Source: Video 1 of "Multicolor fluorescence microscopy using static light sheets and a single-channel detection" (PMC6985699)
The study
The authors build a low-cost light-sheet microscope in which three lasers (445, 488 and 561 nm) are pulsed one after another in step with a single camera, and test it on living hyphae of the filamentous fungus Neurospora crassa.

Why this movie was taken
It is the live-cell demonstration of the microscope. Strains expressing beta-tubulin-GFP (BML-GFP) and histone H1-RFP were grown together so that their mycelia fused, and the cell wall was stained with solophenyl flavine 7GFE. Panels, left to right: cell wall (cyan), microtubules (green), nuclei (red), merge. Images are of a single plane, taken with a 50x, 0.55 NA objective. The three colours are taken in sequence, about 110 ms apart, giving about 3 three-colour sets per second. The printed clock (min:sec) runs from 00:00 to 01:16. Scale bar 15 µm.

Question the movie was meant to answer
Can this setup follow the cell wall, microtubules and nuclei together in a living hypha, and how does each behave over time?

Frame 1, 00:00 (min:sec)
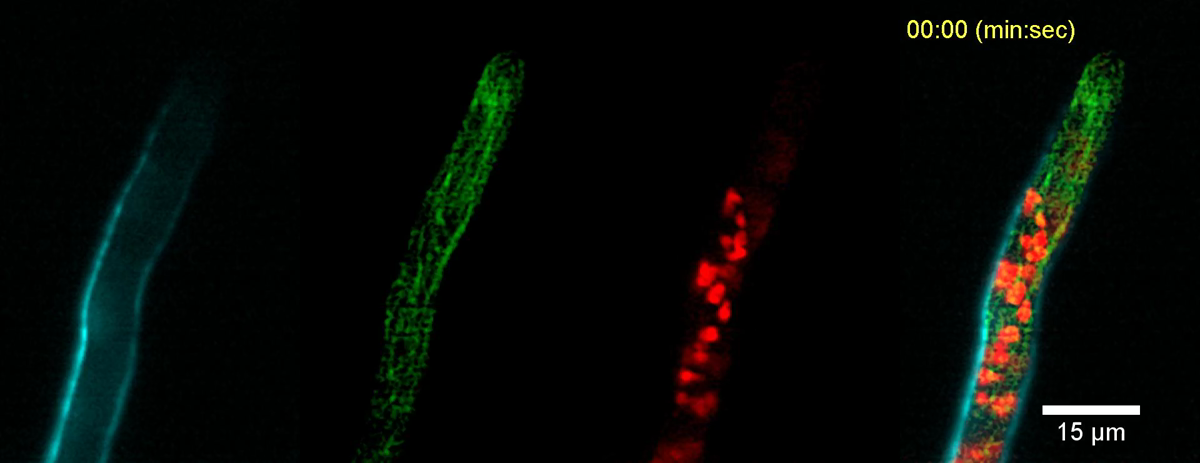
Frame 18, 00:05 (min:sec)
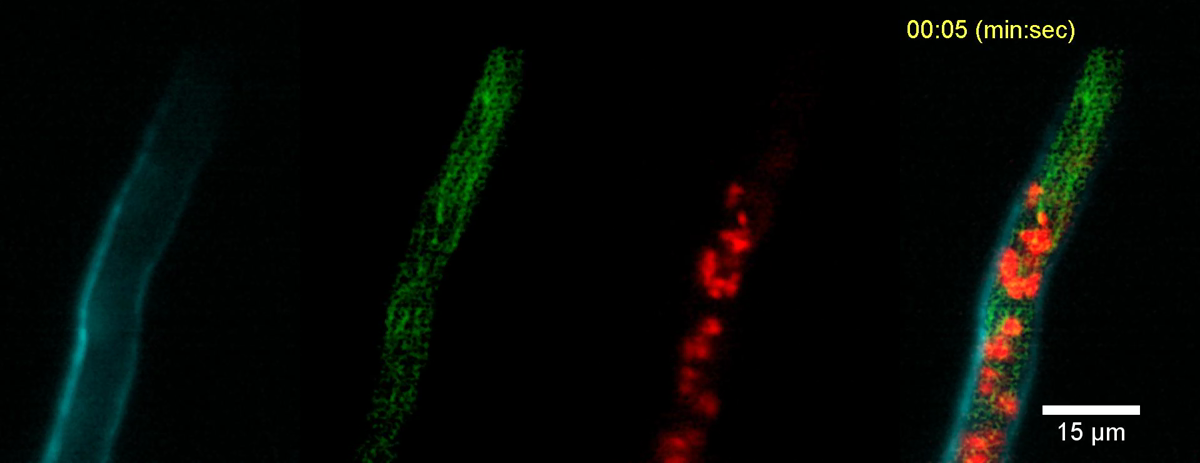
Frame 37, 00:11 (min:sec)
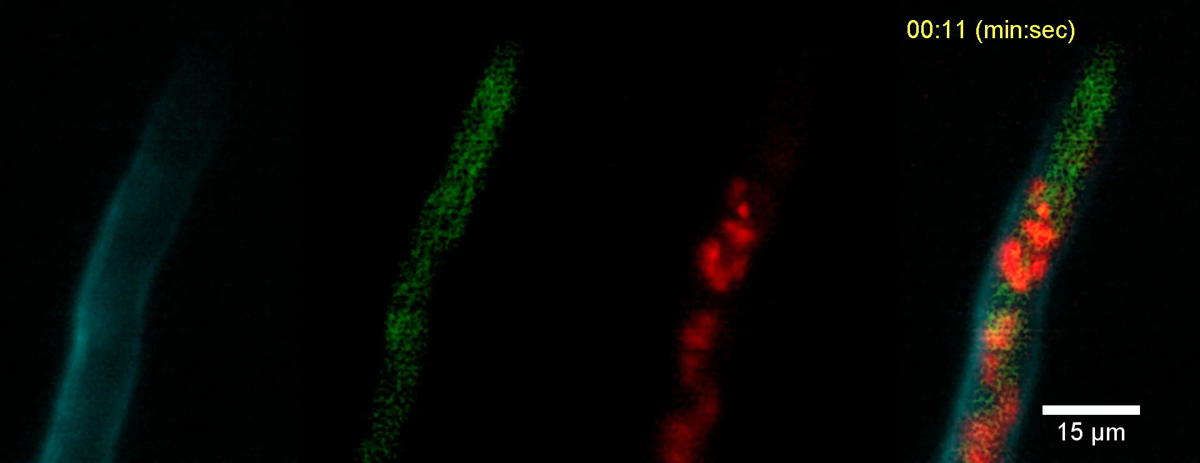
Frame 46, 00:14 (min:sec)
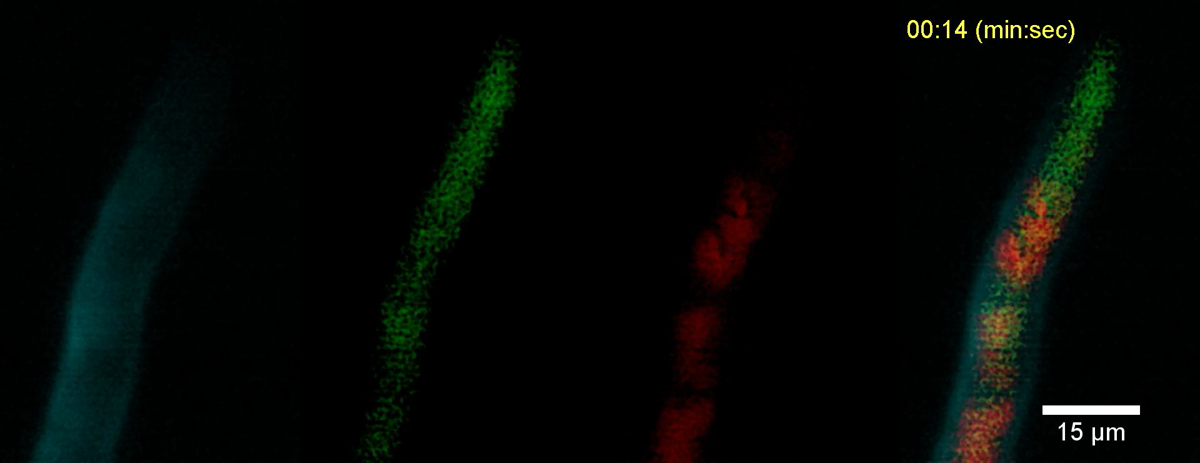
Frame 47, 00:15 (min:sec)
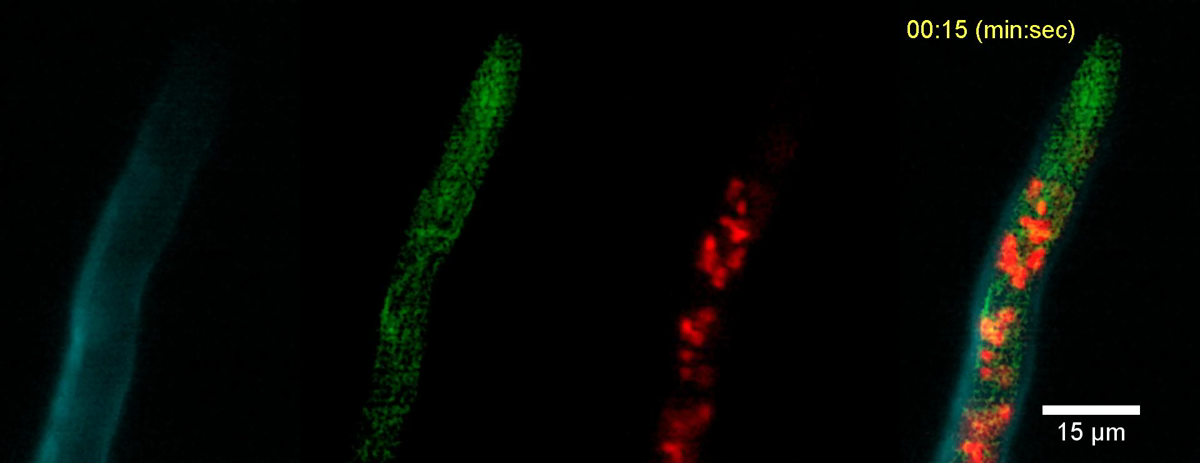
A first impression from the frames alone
H1-RFP signal stays at one site along the wall almost throughout while the tip grows away and other nuclei drift past less than 10 µm behind. The notes treat three things as separate: the early out-of-plane haze, the foremost pair that focuses at frame 51, and a right-flank nucleus that 'arrives' around 00:57-01:04. In the contact sheets all three lie at nearly the same place relative to the wall, and a faint patch is still there at 00:47-00:54. The simpler reading is one or two parked nuclei that go in and out of focus, so the arrival proposed on this flank may be wrong. Between 00:16 and 00:35 the pair hardly moves while the apex advances and the nuclei behind creep forward. In a tube of constant width, plug flow that fills the growing tip should carry these nuclei too. Inference: they may be tethered at the cortex, lie in a slow layer near the wall, or be held by opposing motors. Nuclear identity across the defocused stretches is not proven.

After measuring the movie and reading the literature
Two front nuclei briefly lag a growing fungal tip
In one growing fungal thread the two foremost visible nuclei lagged clearly behind the tip for about nine seconds, but they were not parked: they crept forward, one later kept pace with the tip, and a different nucleus moved up the same side to join them.

The cause cannot be tested here: there is one hypha, one plane, one movie, and no flow tracer, z-stack or inhibitor. What can be tested is movement relative to the wall, and part of that came out against the claim.

A growing Neurospora hypha fills new volume at its apex, and bulk flow is generally thought to carry nuclei forward. The first reader saw H1-RFP signal that seemed parked on the right flank while the apex moved on. Red signal does persist about 19-24 µm along the axis through most of the movie. When the pair is in focus, both nuclei (2 of 2) lag in frames 53-80: 0.059 and 0.048 µm/s, against about 0.24 for the front edge of the group behind and 0.13-0.33 for the tip, depending on threshold. In frames 80-110 the upper nucleus still moves at 0.061, but the lower reaches 0.128, equal to the tip (0.12-0.155 by most definitions) and faster than the group edge. So the lag of both nuclei is shown for about nine seconds, not throughout.

The pair is not still: it gains about 1 µm in frames 55-100. Of 24 tracked patches behind, 23 gain more, but two gain only 1.3-1.5 µm and one of those is slower than the pair in some windows. Speed rises with distance behind the front (Spearman 0.71, 0.62 without the front cluster), so the pair looks like the slow end of a gradient. After about frame 110 the tip hardly advances, so staying in place then is no evidence of being held. The earliest haze may lie 2 µm further back and may not be the same nuclei.

The doubted 'arrival' is real: a nucleus leaves the group and moves from 27.0 µm at frame 140 to 22.4 at frame 203, while old haze is visible ahead of it. The bright flank nucleus of frames 196-203 is most likely this newcomer; the track passes through a defocused stretch.

The ordinary reading is passive slip at the rear border of a nucleus-poor tip zone, quoted as about 12 µm in this species; newcomers also stop near the pair. Tethering, motor braking and a slow wall layer remain untested. The nearest opened paper shows anchored nuclei bypassed by flow in an oomycete; no bypass is seen here. The source paper gives speeds for two other nuclei and mentions refocusing; Figs 6 and 7 do not show this lag. The key 2009 paper could not be opened, so novelty is modest and uncertain.

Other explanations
1. Active tethering or balanced motors (about 0.1). For: both nuclei are slow in 53-80 while the group edge moves about four times faster. Against: they creep; the lower one then moves at tip speed; no nucleus is seen passing them; some group nuclei are nearly as slow.

2. Passive slow layer near a wall (about 0.2, overlaps the favoured reading). For: right of midline; sharp focus coincides with the plane in which the cyan panel shows cross-striations, possibly a glancing view of the surface. Against: the upper nucleus reaches the midline; other right-flank nuclei move faster; depth unmeasured.

3. Focus or registration artefact (below 0.1 for the lag in 53-80). Against: the same frames, focus and registration give different speeds, and all tip definitions exceed both nuclei's point estimates. For: tip rate in 53-80 varies 0.129-0.332 with threshold, and the lowest tip interval (0.078-0.180) overlaps the nuclei's. The comparison with the group edge is firmer.

4. One unchanged pair with no arrival, as the first reader proposed (about 0.05). Contradicted by the right-flank track, though that passes through defocus.

5. The early haze is not the frame-51 pair (about 0.2 for frames 1-50). It has a plausible blurred shape (r 0.85-0.90) but sits about 2 µm further back; unresolved.

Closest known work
Nearest opened: PMC6775453. In the oomycete Phytophthora palmivora about 10% of nuclei in a segment stay near one place and stretch while others flow past; nuclei are slower in subapical regions; tips are nucleus-free up to 9 µm. Same: unequal speeds of neighbouring nuclei, slow front, nucleus-free tip. Differs: oomycete; there nuclei are bypassed and stretched, here no bypass is seen.

PMC5133687 (opened): review quoting about 12 µm from apex to nuclei in N. crassa, citing Ramos-Garcia 2009. No tracks.

PMC2794216 (Ramos-Garcia et al. 2009): tried, not in the open collection; known only through citing papers, so prior description of this lag cannot be excluded.

PMC10411585 (opened): bulk flow and dynein-dynactin move N. crassa nuclei, both directions mentioned. No front lag in passages read.

PMC3741187 (opened): elongation 0.15 µm/s, like the tip here; cites both-way nuclear movement.

Left as new: only wall-corrected speeds of two front nuclei, group edge and tip in one N. crassa hypha over about 19 s.

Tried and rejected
A single average rate over frames 53-110: hid the fact that the lag is mainly in 53-80; replaced by split windows. 1D cross-correlation of whole bands: hit its search limit and correlated poorly outside about frames 55-105. Shared wobble as common cause: detrended correlations from near 0 to 0.26. Haze centroid after frame 130: contaminated by newcomers. Blur-model fit after frame 130: r about 0.35-0.43. Frame 230 as a repeat of frame 1: it resembles frame 229 more; excluded as a jump. Tip retreat in 150-190: coincides with defocus.

